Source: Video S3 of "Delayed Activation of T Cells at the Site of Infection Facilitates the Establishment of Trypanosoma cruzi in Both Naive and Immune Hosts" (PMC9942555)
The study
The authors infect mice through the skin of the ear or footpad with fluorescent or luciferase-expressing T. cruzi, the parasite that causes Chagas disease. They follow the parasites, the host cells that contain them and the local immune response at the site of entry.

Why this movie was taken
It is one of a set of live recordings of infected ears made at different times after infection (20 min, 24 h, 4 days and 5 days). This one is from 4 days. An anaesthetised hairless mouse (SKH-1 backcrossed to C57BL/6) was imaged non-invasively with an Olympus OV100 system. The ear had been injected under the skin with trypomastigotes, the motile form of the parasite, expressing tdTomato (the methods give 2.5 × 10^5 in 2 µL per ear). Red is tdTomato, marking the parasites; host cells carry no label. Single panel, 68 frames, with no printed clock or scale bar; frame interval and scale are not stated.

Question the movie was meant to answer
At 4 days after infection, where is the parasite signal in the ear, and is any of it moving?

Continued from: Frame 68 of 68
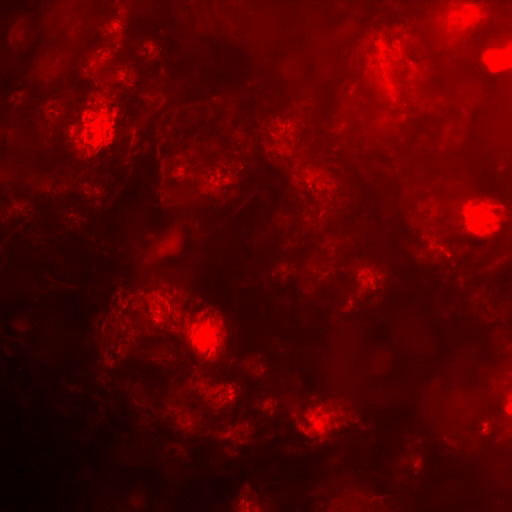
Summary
Four days after trypomastigotes were injected under the ear skin, *T. cruzi* probably persists there mainly as groups of amastigotes inside host cells, with a few motile parasites among them. From other work, trypomastigotes enter nucleated cells and become amastigotes, which multiply in the cytosol with a flagellum too short for swimming. After roughly four to seven days they turn back into motile trypomastigotes and the cell ruptures (PMC7112235).

In this movie, tdTomato was concentrated in intense, compact patches from frame 1, with fainter mottled areas between them. Most patches kept their position, outline and, where not saturated, internal grain to frame 68. A few spots, together well under a hundredth of the field, changed shape in place throughout. A short strand in one mottled patch bent, hooked and regained a bead; a compact body nearby, one side of a ring-like patch and a notched shoulder of the brightest round patch also stirred, and a faint spot below the broad hazy patch brightened and dimmed. No parasite was seen travelling between patches, leaving one or being carried by a host cell. Neither division nor growth was visible, and the real duration is unknown because the frame interval is not stated.

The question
At four days the strongest signal sits in scattered compact patches in the ear skin, and most of it is still. Some of it does move, but in place. The strand and the compact body changed about three to four times as much between frames as equally detailed still patches, without the whole ear shifting. Clear examples are the strand merging with its bead between frames 20 and 21, the rim shoulder around frame 43 and the ring-like patch between frames 54 and 63. The beaded streak and the elongated ridge stayed still.

The movie answers the question well for position and for local movement, and only partly for identity. Wriggling trypomastigotes are the likeliest source of the stirring, but the movie does not show whether they are inside cells. Faint or deep parasites, stirring inside saturated patches, or slow carriage by leukocytes could have been missed.

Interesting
1. A strand in one mottled patch bends repeatedly without leaving, while grainy patches in the same tissue are motionless. It could be a trypomastigote in a host cell close to rupture or one trapped in collagen; blood cells passing in a capillary are less likely, because the patch's total brightness hardly changes. Confidence is high in the movement and moderate in the cause. Faster imaging with labelled host cell membranes and vessels would separate these.

2. A ring-like patch beside the brightest round patch keeps its dark centre while one side brightens, widens and narrows. It could be an infected cell with parasites around its nucleus, or parasites beside a hair follicle or gland. Confidence is moderate that parasites move there and low in the structure. Sections stained for parasites, nuclei and keratin would help.

3. Still and stirring patches lie side by side, and activity does not follow brightness. Cells may be at different stages of the parasite cycle, but depth and saturation could hide movement in others. Confidence is moderate in the difference and low in the cause. Daily three-dimensional imaging of the same patches with a stage-specific marker would test this.

